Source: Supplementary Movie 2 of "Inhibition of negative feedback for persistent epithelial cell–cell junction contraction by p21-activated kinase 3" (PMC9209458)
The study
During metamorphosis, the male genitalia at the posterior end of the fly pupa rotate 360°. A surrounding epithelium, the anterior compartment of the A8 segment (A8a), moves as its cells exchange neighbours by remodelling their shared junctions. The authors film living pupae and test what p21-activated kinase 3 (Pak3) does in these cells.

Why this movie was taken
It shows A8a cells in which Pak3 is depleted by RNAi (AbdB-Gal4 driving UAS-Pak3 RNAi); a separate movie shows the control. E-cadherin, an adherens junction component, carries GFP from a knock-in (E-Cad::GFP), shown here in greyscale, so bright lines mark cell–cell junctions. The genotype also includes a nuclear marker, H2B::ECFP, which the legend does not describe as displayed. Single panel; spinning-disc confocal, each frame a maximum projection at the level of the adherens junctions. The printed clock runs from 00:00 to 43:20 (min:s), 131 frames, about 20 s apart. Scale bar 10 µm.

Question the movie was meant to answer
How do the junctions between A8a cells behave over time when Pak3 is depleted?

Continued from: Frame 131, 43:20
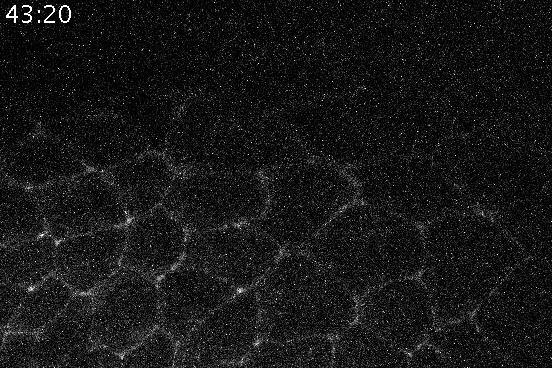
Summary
The A8a epithelium is a sheet joined by E-cadherin adherens junctions coupled to actomyosin. From other work, its cells move around the genitalia by repeatedly remodelling junctions while staying attached (PMC4682055). In this Pak3-depleted sheet, cells stayed joined as a polygonal network for 43 minutes while the sheet was carried about 18 µm, 5 µm of it in the first five minutes; migration and drift cannot be separated. Individual cells pulsed: the small square cell went from 55 to 31 to 52 to 34 µm² between 01:20 and 05:20, and neighbours took up the space, bowing borders that later straightened. Myosin is not shown. E-cadherin signal thinned, fragmented and refilled: the contact between the two stacked cells was a curled stub at 14:00–14:20 and reconnected by 15:00, while the upright contact lost around 23:40 was rebuilt by 27:20 and lost again by 31:00–33:00. Several junctions shrank almost to a point and regrew between the same cells. The signal weakens steadily, probably through bleaching, so late gaps are the least certain.

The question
With Pak3 depleted, junctions are dynamic but rarely finish what they start. The contact between the formerly hooked cell's upper neighbours shrank from 5.6 µm to a point by 12:00 and regrew to 3.5 µm by 18:20. Others fell from 6 to 1 µm and recovered (09:00–12:40), from about 5 to 2 µm and recovered (14:20–24:40), and from 5.5 µm to a point and back to 7 µm (18:20–37:00). One small swap formed by 18:20 and reversed by about 30:00. One near four-way point did resolve into a contact of about 4 µm, although no lost contact was recorded. The authors' control movie shows cells about twice as large, with mostly continuous contacts and apical areas that fluctuate by 4–8%, against 4–13% here. But it also has bright vertices, bowed borders and one contact that went from 6 to 2 and back to 6 µm, so reversal is not unique to Pak3 loss. The sheets differ in cell size and brightness, so the comparison is only suggestive. Tilt and out-of-plane contacts, evident at 05:40, can mimic gaps.

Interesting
First, shortening that reverses before a swap is the clearest behaviour here. Pak3 may help contraction persist until a junction is removed. Confidence is moderate for the pattern and low for the cause, because the control shows one case. Counting completed and reversed shortenings in many pupae, with RNAi-resistant Pak3 rescue, would test it.

Second, junctional actin is probably disorganised rather than simply weak. In the companion Lifeact movies, Pak3-depleted cells carry bright, spiky actin patches at junctions, covering about twice the area fraction seen in the control (2.7% against 1.3%), although display scaling may differ. The companion E-cadherin close-up shows a depleted junction folding into a zigzag, while the control junction is smoother but also bends and dims. Actin protruding at a shortening junction could kink it and dilute E-cadherin. Imaging both together in one junction would tell.

Third, E-cadherin thickened on a contact as it shrank (14:20–16:40) and thinned as it lengthened again (by 20:40), and the swapped contact stayed poor in E-cadherin until it reversed. New junctions may fail when E-cadherin is too sparse. Confidence is low, from few examples. Raising E-cadherin in depleted cells and asking whether exchanges then hold would test it.

